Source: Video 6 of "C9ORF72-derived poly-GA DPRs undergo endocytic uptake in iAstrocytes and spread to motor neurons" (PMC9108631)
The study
The authors make recombinant, fluorescently labelled dipeptide repeat proteins of the kind encoded by the C9ORF72 repeat expansion (linked to ALS and frontotemporal dementia), add them to the medium of cultured cells, and follow what happens to them in glia and neurons.

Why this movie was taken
It is a higher-resolution live view (Airyscan mode) of a few axonal swellings. Primary cortical neurons from wild-type C57BL/6 mouse embryos (E15.5) were grown in a microfluidic chamber, and 1 µM poly-GA (34 repeats) was added on the cell-body side. The printed label says the poly-GA here is the oligomer form. Magenta is the ATTO550 dye on poly-GA; no other marker is shown, so axon outlines are not visible. It is a single panel; white arrowheads mark axonal swellings. No clock or scale bar is printed. The methods give 1.5 Hz for 2 min for axon imaging, but it is unsure that this applies to this clip.

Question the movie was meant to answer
How is labelled poly-GA distributed inside axonal swellings, and does that distribution change over time?

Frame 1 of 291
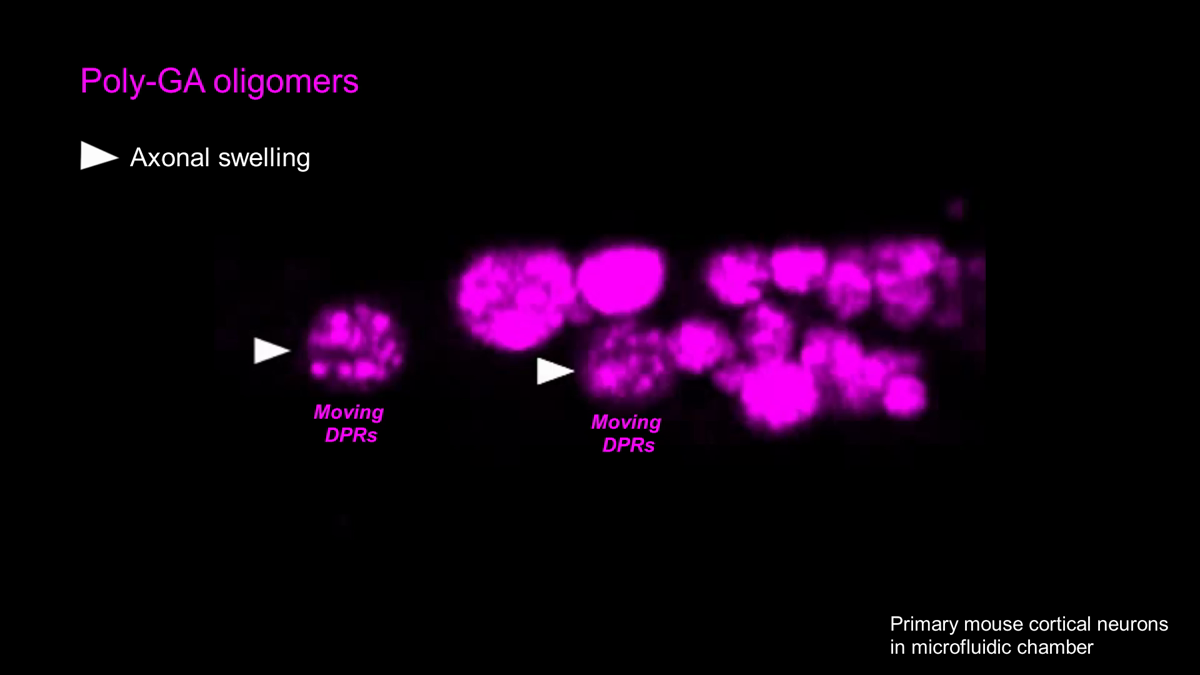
Cortical axons depend on two-way traffic: kinesins carry cargo outward along microtubules, while dynein returns endosomes and autophagosomes toward the cell body for lysosomal breakdown. Where this transport stalls or the cytoskeleton is disrupted, axons commonly balloon into swellings packed with organelles. Here the neurons were offered poly-GA oligomers on the cell-body side, so label in axonal swellings probably reached them by uptake and transport down the axon, though this view cannot show that route. The experiment asks whether poly-GA inside a swelling is locked in a fixed deposit or can still move.

At the start, the swellings already hold poly-GA, but in different arrangements. The two arrowed swellings contain many separate puncta with dim space between them, as expected if the peptide sits in vesicles such as endosomes or lysosomes, or in small free assemblies; ATTO550 alone cannot separate these. A larger neighbour is more densely packed with puncta, and several others look uniformly filled, suggesting a heavier load, although saturated signal could hide puncta there. Little label shows between swellings, so poly-GA is concentrated in them, while the connecting axons stay unseen. The authors mark the puncta as moving, which a single frame cannot test.

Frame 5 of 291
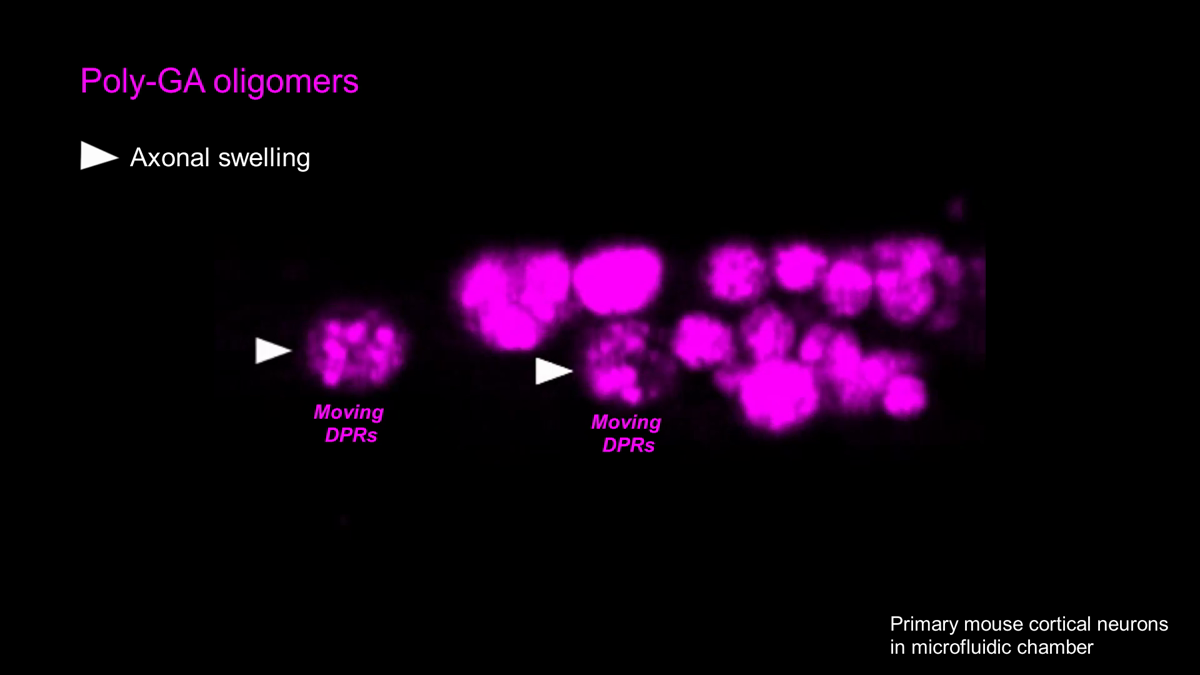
Poly-GA inside the arrowed swellings is mobile rather than locked in a fixed deposit, which supports the authors' label. In the first swelling the puncta take up a new arrangement at every frame, with almost nothing carried over, while the swelling keeps its outline and place, so drift of the whole axon cannot explain it. The second swelling also reshuffles, but part of its pattern persists: the lower side nearest the arrowhead is about twice as bright as the opposite side, so its puncta are already unevenly placed. In both, the puncta stay confined and show no shared direction. That suits vesicles or small assemblies jostling by diffusion in a fluid interior, perhaps with short motor-driven runs and, in the second swelling, some loose local holding; some probably also pass in and out of the focal plane.

The large, heavily loaded neighbour changes more gradually: its crowded puncta resolve into three broad bright masses separated by dimmer clefts whose shape shifts, so material rearranges within a coarser layout. The uniformly filled swelling beside it shows no internal change, but saturation could hide movement there. No poly-GA is clearly seen leaving or entering a swelling.

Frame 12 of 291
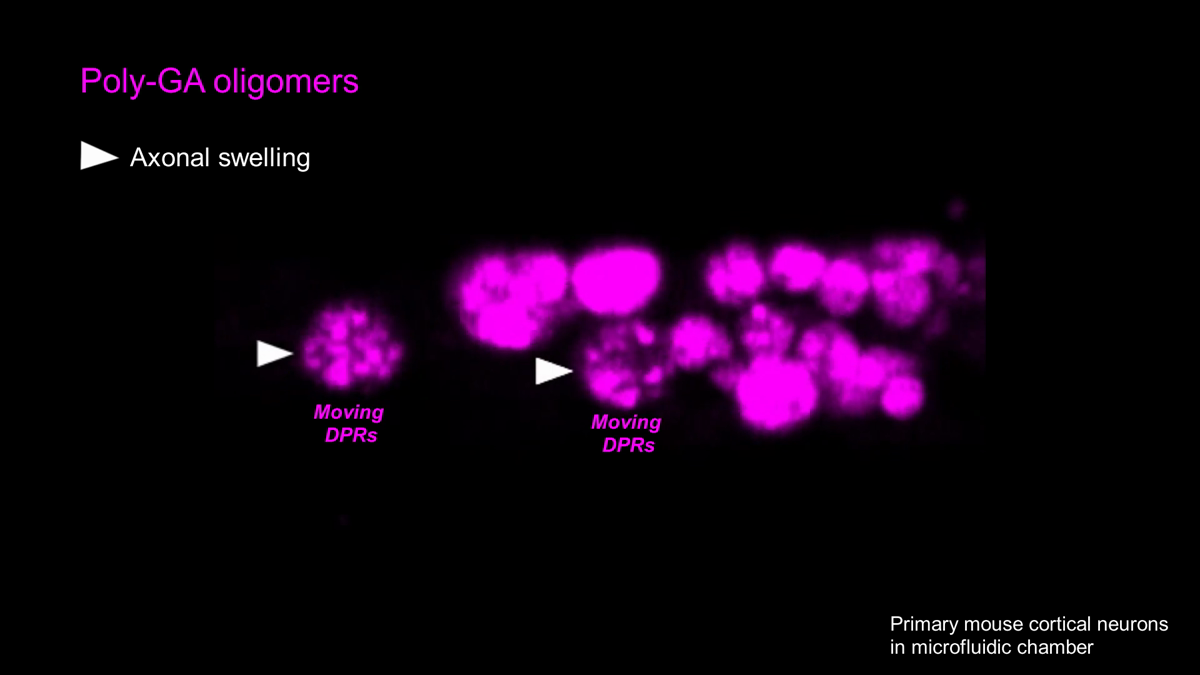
The arrowed swellings keep reshuffling their poly-GA without gaining or losing an obvious amount. The first forms a new pattern at each step, and brief bright clumps separate again instead of growing. The second mixes too, yet its lower side nearest the arrowhead stays about twice as bright as the far side. Persistent, confined mixing fits separate vesicles or small assemblies in a fluid interior better than particles fusing into one stable aggregate. Diffusion, perhaps stirred by motors, could produce it, but without a clock I cannot use speed to tell these apart.

The large neighbour changes within a coarser layout that mostly holds. Its lower mass and right-hand lobe stay bright, while a dim gap opens near the centre and then the centre and left lobe become finely granular. Its crowded puncta are therefore mobile at least there, with overlap probably blurring them into masses; in the two brightest parts, saturation could hide similar movement. The uniformly filled swelling still shows no internal change, so either tighter packing or saturated signal could explain it. I see no clear transfer between swellings.

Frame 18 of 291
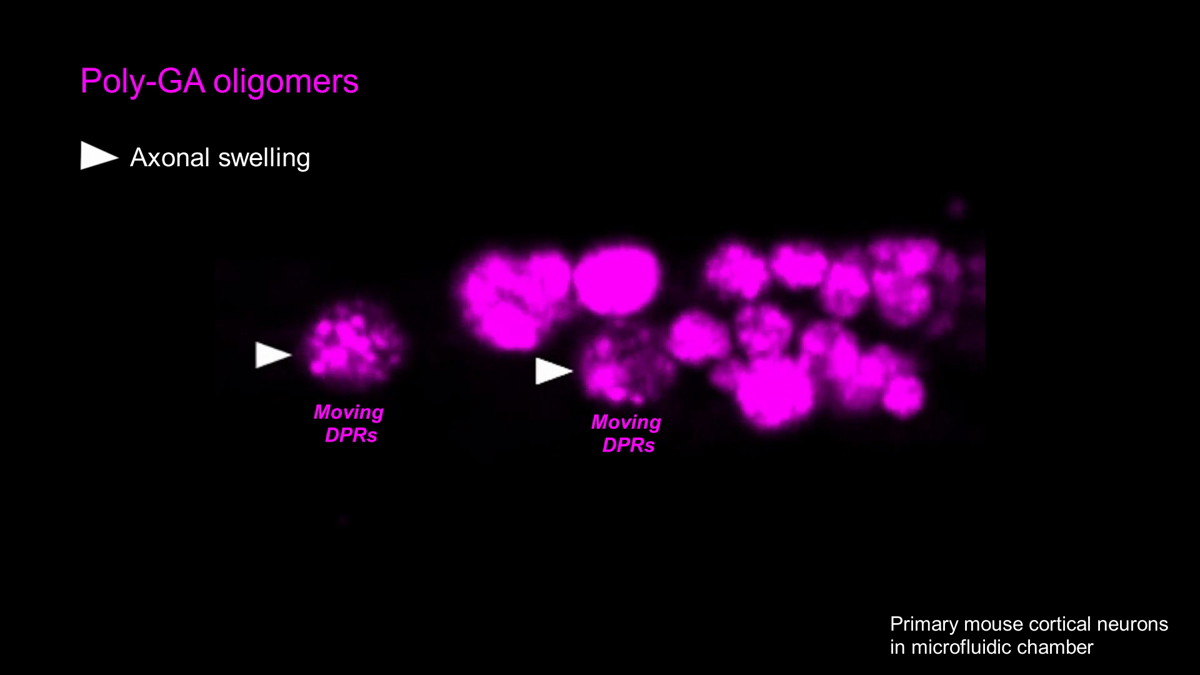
Poly-GA in the second arrowed swelling keeps the uneven arrangement it has had from the start, and the contrast becomes plainer. Its puncta gather toward the lower side nearest the arrowhead while the opposite side fades to a dim haze, and individual puncta within the group still shift. Vesicles may be crowding or loosely tethered there, or others may have moved out of focus; the haze could be such blurred puncta or finely dispersed peptide. This need not mean poly-GA has left. In the first swelling, a bright central clump forms and breaks up by the next frame, so close contact between puncta does not commit them to a lasting aggregate.

The large neighbour shows two behaviours: its upper part keeps changing its speckle and clefts, whereas its lower mass persists throughout. Tighter packing below may slow movement, but the signal there is saturated almost all the time, so movement could simply be hidden. The uniformly filled swelling remains unchanged, with the same reservation.

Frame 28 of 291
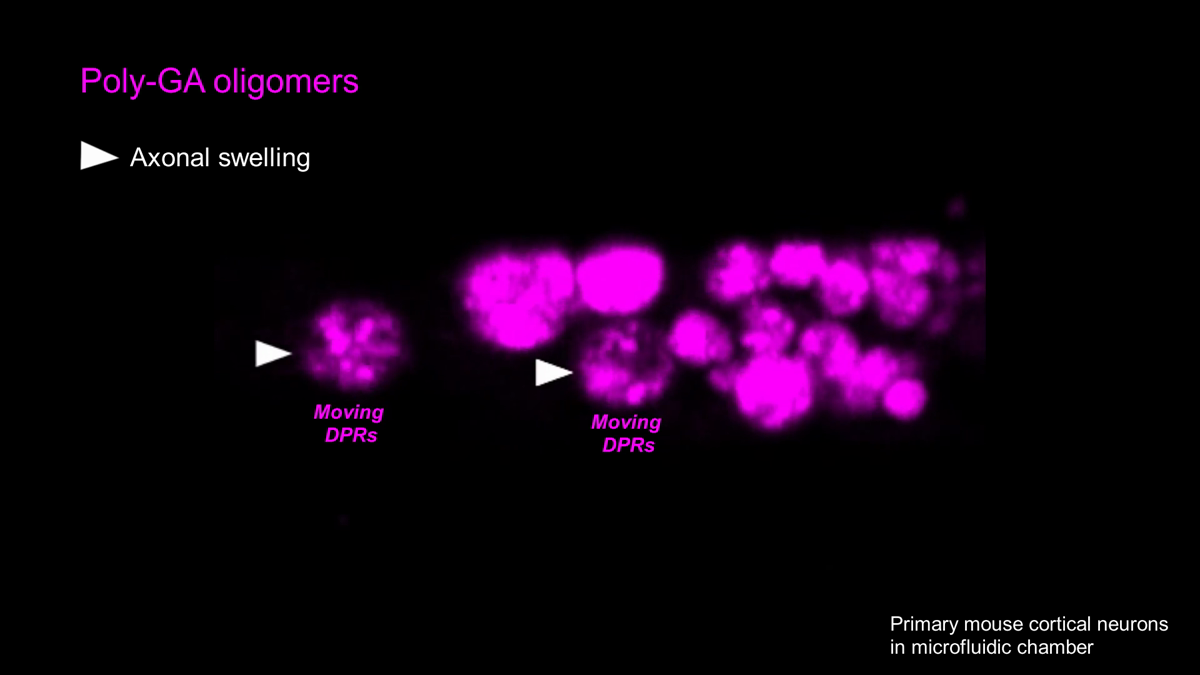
Poly-GA puncta reappear in the side of the second arrowed swelling that had faded to haze, and they keep changing places there, so that region stayed open to them. The imbalance itself is not undone: the side nearest the arrowhead stays more than twice as bright as the opposite side. The returning puncta may have moved across the swelling or come back into focus from above or below; neither requires new poly-GA to enter. The crowd nearest the arrowhead persists through the interval, although its edges shift. Vesicles may be loosely trapped or tethered there while others roam, but I cannot tell whether the same puncta remain. In the first swelling, separate round puncta give way to a finer pattern, then to short clumps, continuing the mixing without lasting coalescence.

The large neighbour's lower mass also persists, but its boundary with the speckled upper part shifts, so it is probably not a sealed deposit; material at its margin may still rearrange. The uniformly filled swelling shows no internal change.

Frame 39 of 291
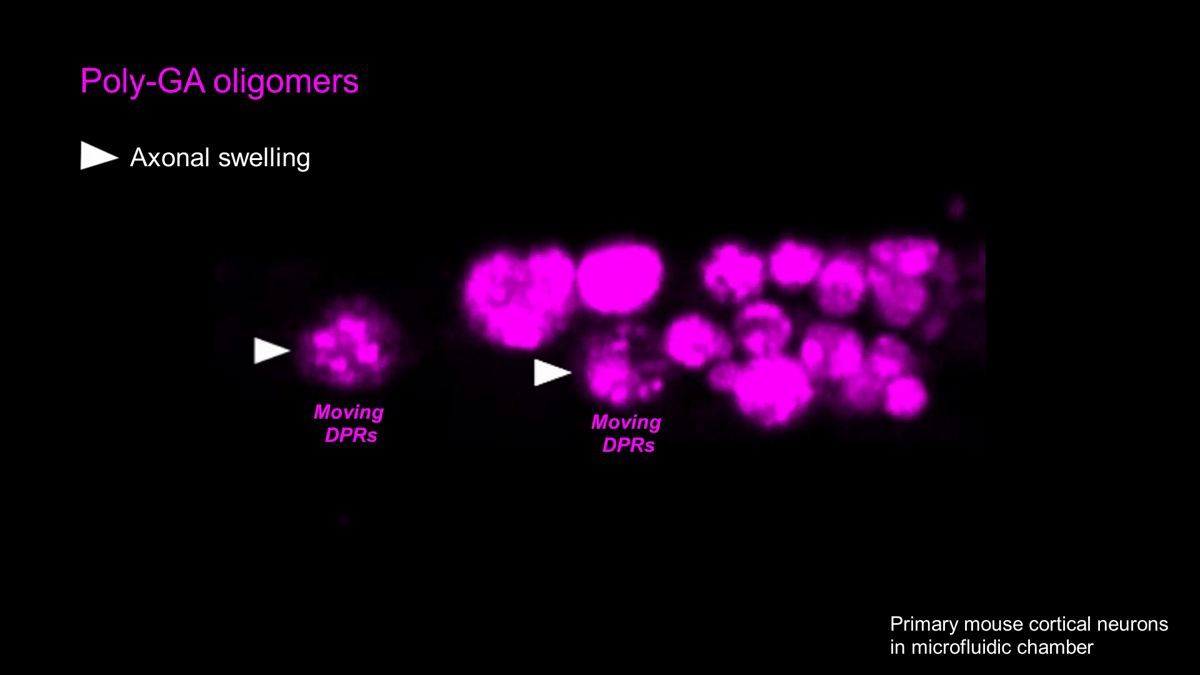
Poly-GA mobility is not special to the arrowed swellings. In the crowded group beyond them, several moderately loaded swellings also rearrange inside fairly steady outlines. In the one just above the group's heaviest swelling, the speckle gives way over the last four frames to a bright cap and sides around a dim interior, at first with a bright spot still crossing it. That dim region could be an unlabelled organelle or just fluid between vesicles.

The first arrowed swelling passes from scattered puncta through short chains to a central cluster surrounded by haze. Its earlier clumps came apart, so this is probably another chance crowding, or a shift in focus, rather than the start of an aggregate. The second still keeps its crowd nearest the arrowhead, while sparser puncta come and go opposite, strengthening the case for loose local trapping.

In the large neighbour, the lower mass briefly extends into the centre, then a dim gap opens there and speckle returns. Its margin therefore exchanges or rearranges material, though its core may still be tightly packed. The uniformly filled swelling remains uninformative.

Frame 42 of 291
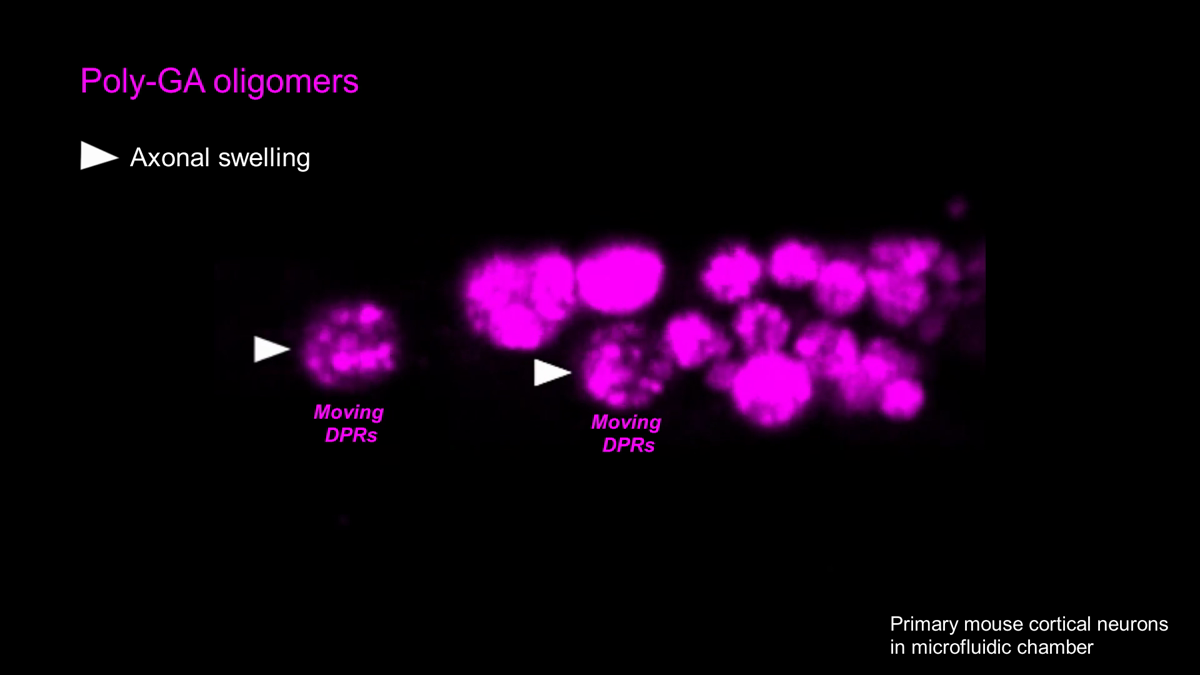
The first arrowed swelling disperses its central cluster at once: its puncta spread across the interior, then form a short row on the lower side with a few others opposite. That supports my reading of chance crowding, or a focus shift, rather than the start of an aggregate. The second swelling keeps its crowd nearest the arrowhead, now about three times as bright as the opposite side, though puncta within it continue to rearrange.

The swelling above the crowded group's heaviest member keeps its bright rim, and its dim centre becomes clearer as the spot that crossed it goes; the rim itself breaks into shifting puncta. A space that stays dim while its border changes is less likely to be a chance gap. An unlabelled organelle may be keeping poly-GA out, or the label may lie around the wall of a larger compartment.

In the large neighbour, the lower mass stays rounded and the right-hand lobe stands apart, separated by dim clefts from a finely speckled remainder. This three-part layout has outlasted many changes of the finer speckle, so the contents may be loosely partitioned, or adjoining swellings may overlap. Without a membrane or axon marker, I cannot tell which.

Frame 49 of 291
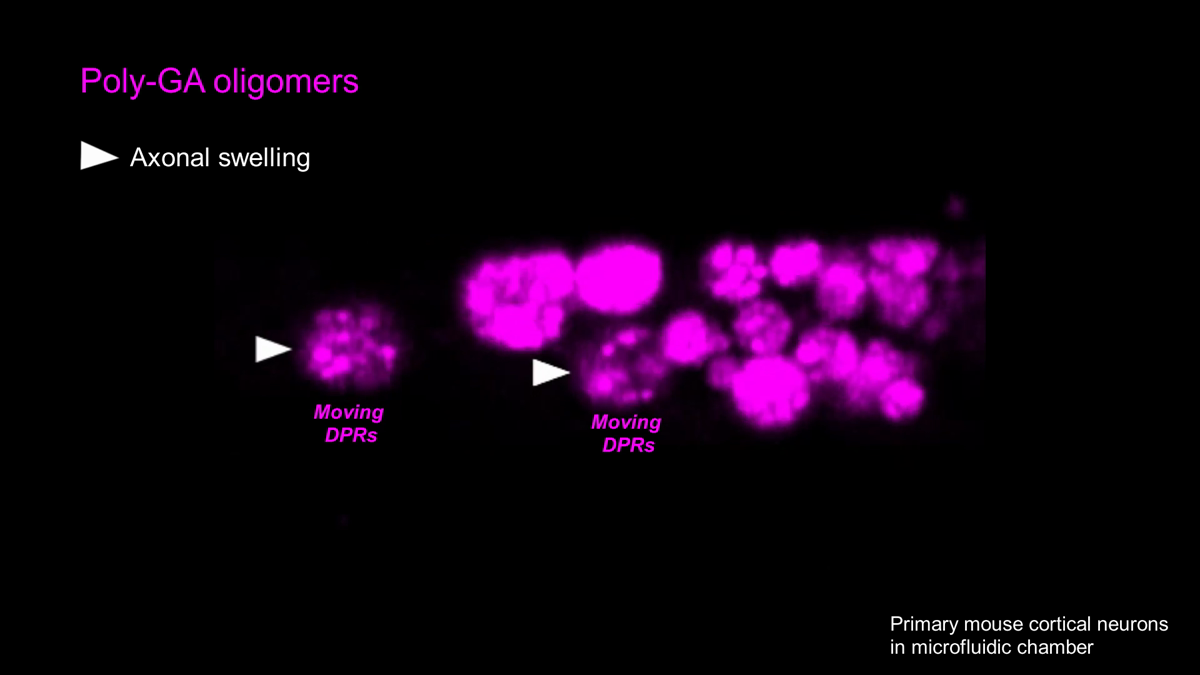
Poly-GA in the second arrowed swelling loosens the crowd that had stayed nearest the arrowhead. That crowd weakens through the interval and thins most over the last two frames, leaving a few puncta there and others spread around the swelling. Any trapping is therefore weak and reversible, although puncta leaving the focal plane would look similar, and the dimmer signal alone does not show that poly-GA has left. The first swelling keeps remixing: its puncta crowd to one side, spread around a dim centre, then scatter again, still without lasting coalescence.

The swelling above the crowded group's heaviest member keeps its rim and dim centre for four more frames, then label fills the centre. Whatever kept poly-GA out of that space can therefore move, open or pass out of focus.

The large neighbour opens a central gap above its lower mass for a few frames, and speckle then refills most of it; its right-hand lobe stays bright, although its edge blends into the rest. In the crowded group, the upper swelling nearest this pair resolves into separate round puncta with dim spaces between them, so its near-solid look came at least partly from overlapping puncta rather than one continuous deposit.

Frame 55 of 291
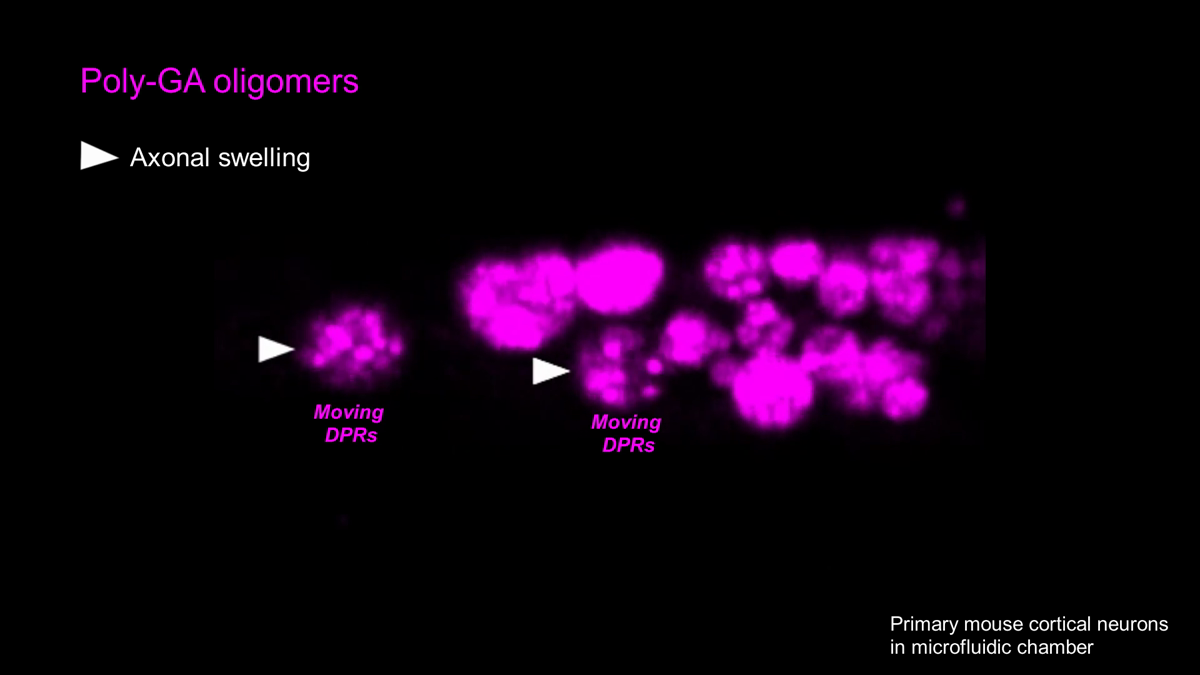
Poly-GA regathers in the second arrowed swelling on the side nearest the arrowhead, where the crowd had just thinned. It blurs into one broad patch for a few frames, then separates into distinct round puncta by the end. Puncta returning to the same place strengthens the case for weak local trapping, perhaps by organelles or cytoskeleton, and their separation again argues against fusion. Focus changes could produce part of this cycle. In the first swelling, puncta line up in short rows, scatter into a finer pattern, then reappear as separate round spots before bunching centrally, so mixing has not slowed.

The swelling just above the crowded group's heaviest member recovers its bright rim and dim centre after only a few frames without them, most clearly as a near-complete ring, before part of the rim breaks into clumps. Return of the same layout in the same place is hard to explain by chance gaps; an unlabelled organelle moving in and out of focus, or a hollow labelled compartment, fits better.

The large neighbour keeps its lower mass while the speckle above it rearranges, and the uniformly filled swelling shows no internal change.

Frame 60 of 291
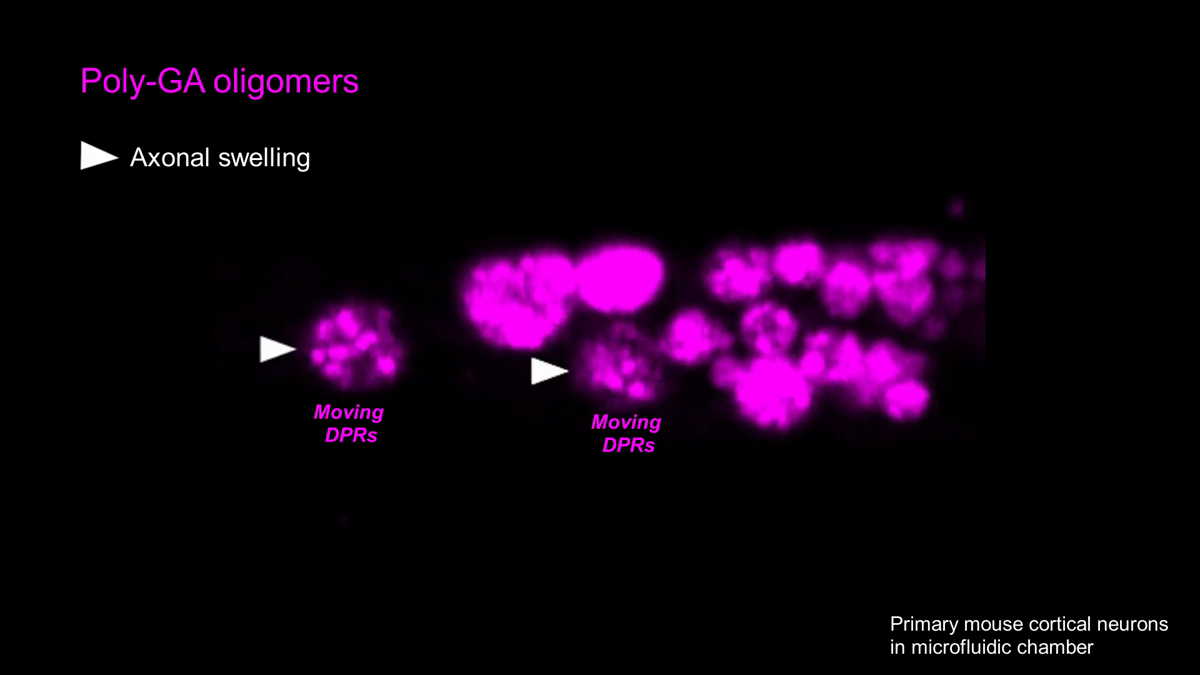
Poly-GA in the swelling just above the crowded group's heaviest member holds its bright rim and dim centre throughout, although the rim's puncta shift and its gaps change place. That persistence makes a chance gap less likely: an unlabelled organelle or dense cytoskeleton may be keeping poly-GA vesicles near the edge. A hollow labelled compartment could look similar, and a membrane marker would be needed to decide.

The first arrowed swelling sorts its puncta into rows, scatters them, dims to a few spots, then fills again with bright puncta and short rods. The rods are probably neighbouring vesicles touching. Because brightness returns with no visible entry of label, the dimming probably reflects puncta leaving focus rather than loss of peptide. The second swelling still keeps its brightest puncta on the lower side while the opposite side fades to haze, consistent with weak local trapping.

A faint single punctum, roughly a tenth as bright as the swellings, is also present outside them, in the gap between the two arrowed swellings. It moves away from the first by about a quarter of that swelling's width. It is probably a poly-GA vesicle in a thin, unseen stretch of axon, though its source is not visible. The large neighbour again opens and partly refills its centre above the persistent lower mass.

